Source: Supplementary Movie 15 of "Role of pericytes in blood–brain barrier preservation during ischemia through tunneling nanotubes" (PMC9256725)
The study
The authors co-culture human brain astrocytes with human brain pericytes or endothelial cells and film contacts between the cells and the behaviour of labelled mitochondria, in normal conditions and after the astrocytes have been stressed.

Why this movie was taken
It belongs to the staurosporine experiments. Astrocytes were treated with staurosporine (1 µM, 3 h), a drug that induces apoptosis, then washed and co-cultured with untreated pericytes for up to 24 h. From the text, this is the condition without the microtubule drug vincristine. Red: MitoTracker Deep Red, loaded into the pericytes beforehand, marks their mitochondria (potential-dependent). Blue: CellMask Orange, loaded into the astrocytes, marks their plasma membrane and, after some hours, internalised vesicles. Grey: apparently transmitted light. Single panel, live time-lapse fluorescence; the printed clock runs from 0 to about 21 min, about 8 s per frame on average (161 frames). Scale bar 25 µm. The last frame shows only the grey image; the reason is not stated.

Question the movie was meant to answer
Where are the pericyte-derived mitochondria relative to the astrocytes, and do they change position over time, and if so, by what route?

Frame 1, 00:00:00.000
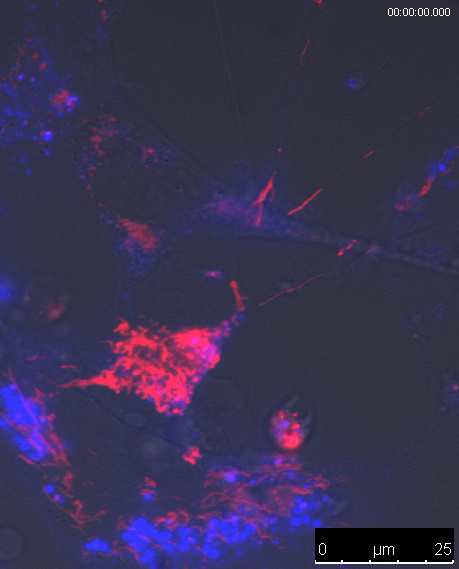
This is a two-cell model of the blood-brain barrier's support layer: astrocytes recovering from staurosporine, a kinase inhibitor that triggers mitochondrial apoptosis, cultured with untreated pericytes. Cells of this kind can join through thin membrane bridges (tunnelling nanotubes), and in other systems motors carry mitochondria along microtubules inside such bridges to stressed neighbours. The movie tests whether pericyte mitochondria reach astrocytes, and by what route.

The likely donor is the central cell, which is packed with a dense, branched MitoTracker-labelled network and has few CellMask vesicles, mostly along one flank; it is probably a pericyte with polarised mitochondria. The cells below and to its left hold large clusters of CellMask vesicles, as expected of astrocytes that have internalised their membrane dye, yet thread-like labelled mitochondria lie among them. Transfer may therefore have begun before filming, although dye leakage or overlapping cells could also produce this mix.

Between cells, single elongated mitochondria several micrometres long lie in line along very thin processes, and others sit at the weakly CellMask-positive junction where processes converge. That arrangement suits transport along a cytoskeletal track, but one frame cannot show movement. A small rounded body containing clumped mitochondria may be a dying cell or shed fragment. Most cells remain spread and attached.

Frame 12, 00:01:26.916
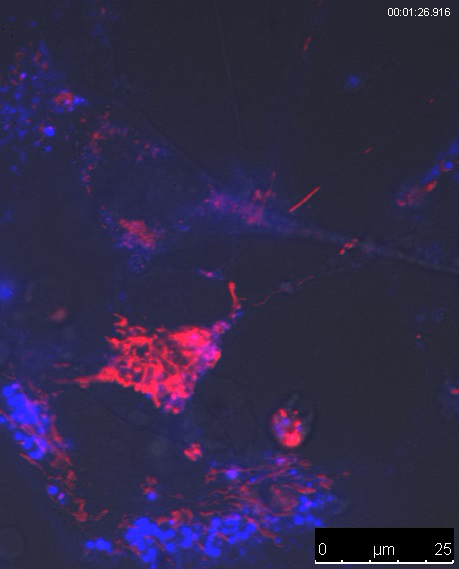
One mitochondrion begins a directed run while most others in the thin processes stay parked. In a process running away from the junction, the outermost mitochondrion holds still for about half a minute, then slides outward in nearly every frame, covering about 2.4 µm in 55 s (roughly 45 nm/s), while the one behind it barely moves. In membrane nanotubes between heart cells, mitochondria average about 17.5 nm/s and depend on microtubules and kinesin; axonal runs are much faster (PMC5833423). A microtubule motor is therefore plausible here, though neither motor nor track is labelled. The run heads away from the junction.

At the weakly CellMask-positive junction, the long, branched mitochondria shorten within about half a minute, leaving small patches and a faint strand. The MitoTracker signal summed over the junction stays nearly constant, so they have probably folded or drawn into it rather than lost membrane potential. The straight mitochondrion beside them stays bright and almost stationary.

The central cell's network flexes without sending a visible mitochondrion into its processes, and the astrocyte-like cells keep their vesicle clusters and thread-like mitochondria. No cell-to-cell transfer is visible yet.

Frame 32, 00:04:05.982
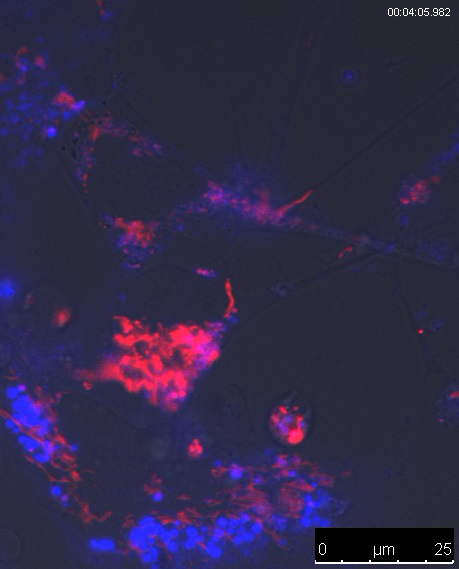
Mitochondria now move in both directions along one thin process, which fits a two-way track, probably microtubules. The outermost one continues its run, going another 1.5 µm outward in under half a minute before its signal is lost; the one behind it fades without moving, probably by leaving the optical plane.

Nearer the junction, the long, straight mitochondrion advances inward by about 1.7 µm in two steps. Its inner end reaches toward the junction within the first minute while the outer end stays put; then it bends, and the outer end follows, mostly in the last minute. Its inner end now meets the CellMask-positive junction. The average pace, about 10 nm/s, is close to that of mitochondria in membrane nanotubes elsewhere (PMC5833423). Opposite movements argue against simple dragging of the whole process, though a tilted mitochondrion crossing the focal plane could mimic part of the inward slide. Arrival at the junction is not proof of entry into an astrocyte.

The central cell's network turns from fine threads to thicker, blurred clumps. This could be fragmentation or swelling, but its side process blurs too, so focus change probably contributes. The astrocyte-like cells keep thread-like mitochondria beside their vesicles.

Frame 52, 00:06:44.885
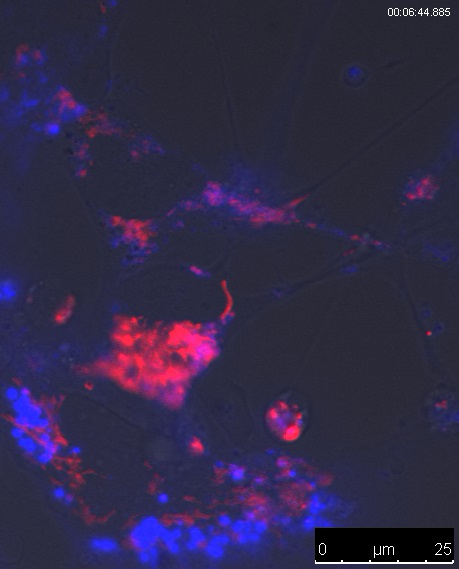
The long mitochondrion keeps drawing into the junction at an unchanged pace, and no pericyte-to-astrocyte crossing is visible. Its outer end recedes by another 1.6 µm, much as in the previous interval, while the whole organelle fades and its inner end can no longer be told apart from the group already there. It may be sliding into the wider part of the process and out of focus, although tilt could give the same look.

Beyond the junction, several small MitoTracker-labelled bodies now lie in line along the CellMask-positive process, while the curved mitochondrion beside it fades. Most brighten in place over several frames, so coming into focus is likely, but the outermost creeps about 1 µm farther out. Either way, labelled mitochondria share this astrocyte-marked process, a plausible route.

Near the field's edge, a rounded, CellMask-filled body carrying a few labelled mitochondria shifts by about 2.5 µm as a unit, so some mitochondria change position simply by riding inside a moving body.

The central cell's network merges into a haze while the mitochondrion in its side process becomes smoother and sharper, which favours a shift in focal depth over swelling or fragmentation. MitoTracker stays strong there, so there is no sign of wholesale depolarisation.

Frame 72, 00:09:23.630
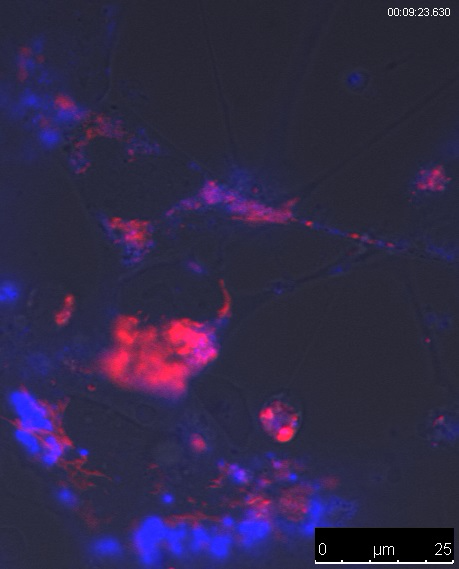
Whole CellMask-positive structures now carry mitochondria farther than any single mitochondrion travels. Across from the junction, a swelling packed with labelled mitochondria moves about 3 µm along the line of the CellMask-dotted process attached to it, at roughly 1 µm per minute, probably a retracting process end. The rounded, CellMask-filled body near the field's edge shifts another 2.5 µm. In both, mitochondria and CellMask move together.

On the process beyond the junction, the inner small mitochondria are parked to within about a micrometre, but the outermost one advances. Within about two minutes it stretches past a CellMask vesicle that keeps its place, then compacts nearly 3 µm farther out. Overtaking a vesicle in the same process suggests motor-driven movement, here away from the junction, though a second mitochondrion coming into focus is possible. At the junction, the incoming mitochondrion's outer end recedes by another 1 µm or so.

The central cell's mitochondrial mass loses its tapered side and its lower edge rounds, mostly late. It may be contracting, but astrocyte vesicles blur while nearby thread-like mitochondria sharpen, so changing focal depth could explain much of this. MitoTracker remains strong, arguing against wholesale depolarisation. No crossing into an astrocyte is seen.

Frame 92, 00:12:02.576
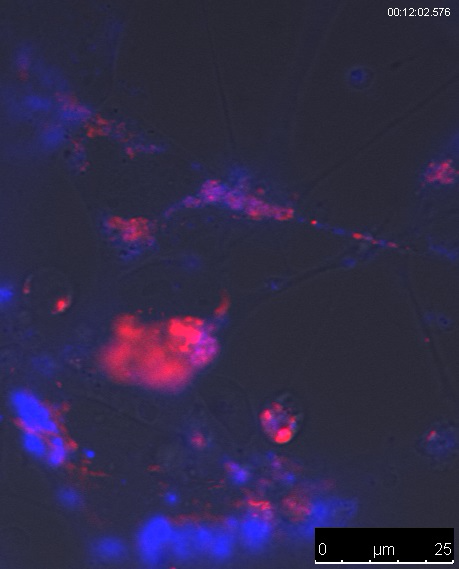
Mitochondria at the CellMask-positive junction appear to shorten and round up rather than cross it. The elongated group, including the arrival tracked earlier, becomes granular from about halfway through, with a ring-like body at its outer end. Fission or swelling under stress could do this, possibly aggravated by illumination, although a focus change may exaggerate it. Along the process beyond, the small mitochondria shift outward by only about 0.5 µm, barely above their frame-to-frame wobble, and neighbouring CellMask vesicles shift with them, so the process itself moved.

The mitochondria-packed swelling keeps retreating along its process, by about 2 µm, and the rounded, CellMask-filled body at the field's edge travels nearly 3 µm more.

To the left of the central cell, the larger labelled cluster compacts while a smaller piece, faintly present since the start, stays about 7 µm away. A rounded outline about 8 µm wide now shows more clearly, with both pieces near its rim. This is probably one body, either a swelling bleb or a detached fragment, resembling the rounded body below the central cell.

The central cell's lower edge rounds further and its side-process mitochondrion looks shorter, which fits contraction, but both also blur. No mitochondrion visibly enters an astrocyte.

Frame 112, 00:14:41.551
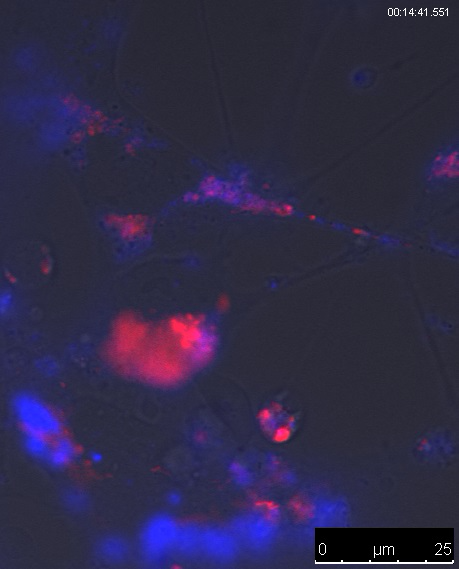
A small rounded body left of the central cell now behaves like a detached or loosely tethered fragment. Its outline swings away from that cell by roughly 5-6 µm, mostly in the first minute, then only wobbles. Two MitoTracker-labelled pieces stay near its rim about 7 µm apart while their line turns, so it probably rotates as a unit. This favours shedding over the fixed bleb I considered, and passive drift over transport on a track. Its cell of origin is unknown.

In the CellMask-positive process, the two inner mitochondria stay parked, and they move sideways by under 1 µm together with the junction's outer end, so the process itself is shifting. The outermost ones fade without a visible run, probably by leaving focus; local depolarisation is possible. The granular junction mitochondria do not advance.

The central cell's mass loses more texture, and its side-process mitochondrion shortens to a rounded blob; rounding or defocus could explain both. Still, no crossing into an astrocyte is seen.

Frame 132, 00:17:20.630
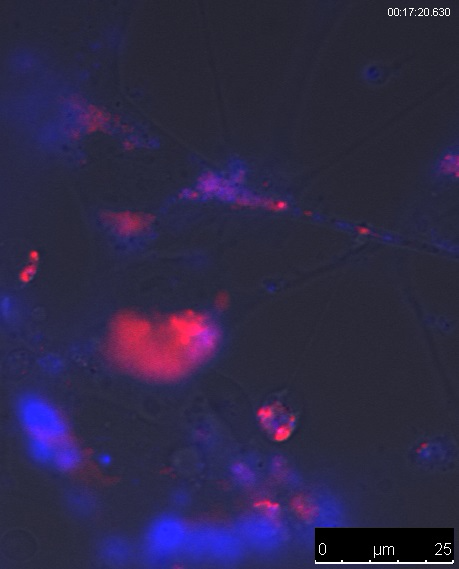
Two mitochondria in the CellMask-positive process move apart, most likely because the process between them stretches. The inner one slips about 1 µm back toward the junction, mostly in the second half, in step with the junction's retreating outer end. Its outer neighbour moves about 1 µm outward to where a side process joins, widening their gap from roughly 8.5 to 10.5 µm. The CellMask vesicles give an internal check: those near the inner mitochondrion stay with it, while those on either side of the outer one shift outward by about 1 µm too. The outer mitochondrion therefore mostly moves with the process contents, and any motor-driven part is small.

The loose body left of the central cell drifts farther off. One labelled piece leaves the field at its edge, while the other becomes brighter and two-lobed, probably by tumbling into focus rather than repolarising. A wider recording of the same field shows the missing piece just outside, still about 7 µm away across a round outline, so the body still moves as a unit.

The mitochondria-packed swelling beyond the junction retreats nearly 2 µm and reaches the field's edge. The central cell changes little. No mitochondrion visibly enters an astrocyte.

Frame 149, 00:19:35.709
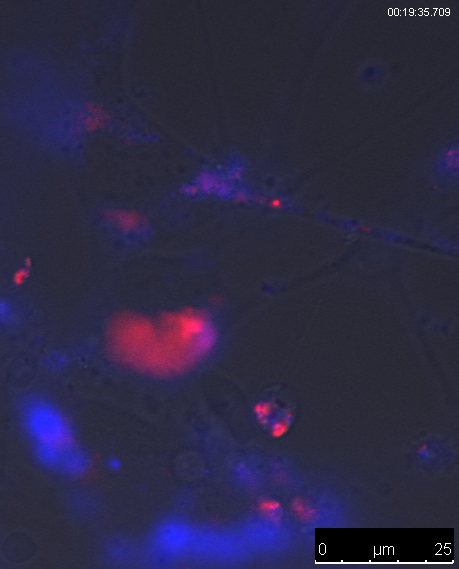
Mitochondria in the CellMask-positive process still show no sustained run toward an astrocyte. At the junction's outer end, the elongated group loses its dim inner stretch, leaving one compact, bright mitochondrion that retreats about 1 µm inward, which fits slow pulling-in. Farther out, the mitochondrion near the side branch edges outward by about 0.5 µm while the branch point slides 1-2 µm toward the junction. The CellMask vesicles on either side of that mitochondrion also edge outward, so it stays with the process contents; it is the side branch that slides along the process. It also looks two-lobed for a while, perhaps lengthening or dividing.

MitoTracker drops by about a quarter across the field in a single 8 s step near 19:20, and CellMask falls at the same moment. The small mitochondrion between the two brighter ones is lost at that step, and the central cell's side-process mitochondrion nearly vanishes. A change in recording explains this better than depolarisation or fading of individual organelles.

The rounded body below the central cell keeps its labelled clumps, and the loose body at the left drifts 1-2 µm farther off, consistent with passive movement. Labelled mitochondria remain beside astrocyte vesicles, but no entry is seen.

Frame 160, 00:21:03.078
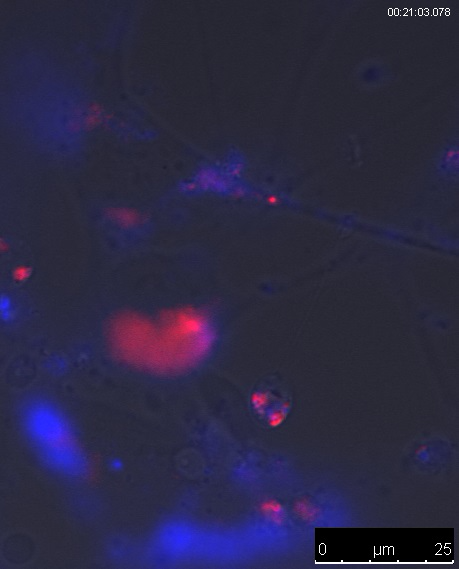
The junction ends this sequence without passing a mitochondrion to an astrocyte. Its compact, bright mitochondrion shifts by about 0.9 µm, but the junction's CellMask and the process beyond shift the same way by similar amounts, so the whole strand moves and no further pulling-in or transport is needed. The mitochondrion near the side branch fades in place around midway, while the branch stays visible in transmitted light; loss of focus or bleaching is likelier than local depolarisation, but these cannot be separated.

The rounded body below the central cell shifts nearly 2 µm toward that cell, mostly in the second half. Its mitochondrial clumps keep their spacing, so it moves as a unit, probably loosely attached and passively displaced.

The left-hand body's two-lobed piece becomes compact as labelled material appears about 6 µm away at the field edge. This is its partner rotating back into the field, as expected of one tumbling body.

The central cell remains the brightest, although its summed MitoTracker signal is now about 60% lower than at the start. Signal across the whole field has fallen nearly as much, so bleaching, defocus and recording changes explain it better than depolarisation of this cell. Labelled mitochondria lie beside astrocyte vesicles throughout, but how they got there was not captured.

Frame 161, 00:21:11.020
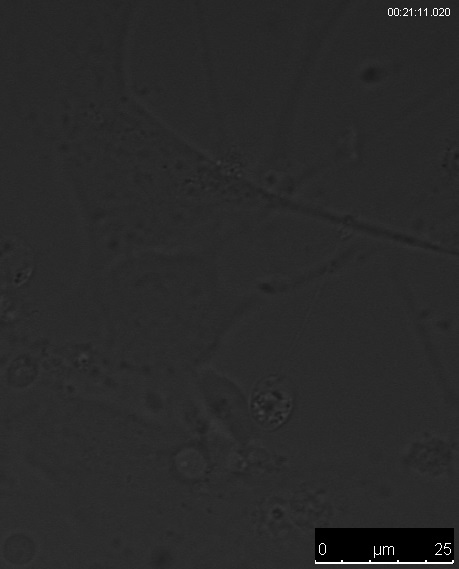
The loss of MitoTracker and CellMask signals is almost certainly not a cell response. Both dyes vanish everywhere in one 8 s step while the cells stay in place, so the fluorescence was probably not recorded in this final frame. It says nothing about membrane potential or transfer.

The transmitted-light view does show that the cells' connections persist. The long process still runs unbroken past the granular junction, and a thinner, beaded process links toward the cells below. The round body below the central cell holds position, about 7-8 µm wide, packed with granules and lying against a cell edge. It could be an apoptotic fragment or a small dying cell.

The central cell is no bright, refractile ball; a faint oval outline, possibly its nucleus, borders the notch of its mitochondrial mass. Perinuclear packing and defocus therefore become likelier than the whole-cell rounding I suggested earlier. Across the movie, mitochondria occupied plausible bridges, but no delivery into an astrocyte was seen.

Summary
Pericytes carry polarised, MitoTracker-labelled mitochondria, and staurosporine-stressed astrocytes carry CellMask. Thin processes link the cells and could serve as tracks. At 0 min, long single mitochondria already lay in such processes, at a weakly CellMask-positive junction and beside astrocyte vesicles. Three mitochondria then moved along processes. One ran about 4 µm away from the junction between roughly 0:30 and 1:50, at about 50 nm/s. On the same process, a longer one drew inward to the junction from about 1:30, at a steady 10 nm/s or so. Between about 6:45 and 8:35, a small one passed a stationary CellMask vesicle and advanced nearly 3 µm outward along the CellMask-positive process. Other small mitochondria there moved only with the process. By 12 min the junction mitochondria looked granular, and the junction's outer end then pulled slowly inward. The largest displacements were of CellMask-positive bodies carrying mitochondria: a probable retracting process end and a rounded body each moved more than 10 µm. A loose body left of the central cell swung away just after 12 min. The central cell, probably a pericyte, lost network detail and about 60% of its signal, but so did the field as a whole, so defocus, bleaching and recording changes explain most of it. No mitochondrion visibly entered an astrocyte.

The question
The movie answers this partly. Position is the clearest part: MitoTracker-labelled mitochondria lie beside astrocyte vesicles at 0 min, and within the CellMask-positive junction and process at 6:45 and 12:02. Without depth information, overlapping cells are not excluded. Some mitochondria do change position, by two routes: single ones slide along thin processes, toward or away from the junction, and groups are carried inside moving CellMask-positive bodies. The slides fall near speeds reported in membrane nanotubes between heart cells, where movement needs microtubules (PMC5833423), but microtubules were not labelled here. Most other mitochondria are parked or move with their surroundings. Passage into an astrocyte was not captured, and MitoTracker, including Deep Red, can pass between cells without mitochondria (PMC13030966), so dye leakage could mimic earlier transfer. The final frame, without fluorescence, adds only that the processes persist.

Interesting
1. Several rounded bodies or process ends hold both mitochondria and CellMask, including the one below the central cell, about 7-8 µm wide, and two that travel more than 10 µm. Such bodies could carry mitochondria without a bridge, or be dying cells and retracting processes. Confidence is high for the contents and movement, and low for the role. Annexin V, a caspase reporter and longer filming to catch uptake would test this.

2. Junction mitochondria change from elongated to granular by 12 min. This could mean fission or swelling, from stress or illumination. Confidence is moderate, because focus drifts. Z-stacks, a genetically encoded matrix label, Drp1 inhibition, and low-light and unstressed controls would separate these.

3. The probable pericyte carries CellMask along one flank from the start. Astrocyte membrane may pass to pericytes, making exchange two-way, but dye leakage, overlap or a misidentified cell are alternatives. Confidence is low. Genetically encoded membrane and mitochondrial markers in each cell type, plus a conditioned-medium control, would decide.

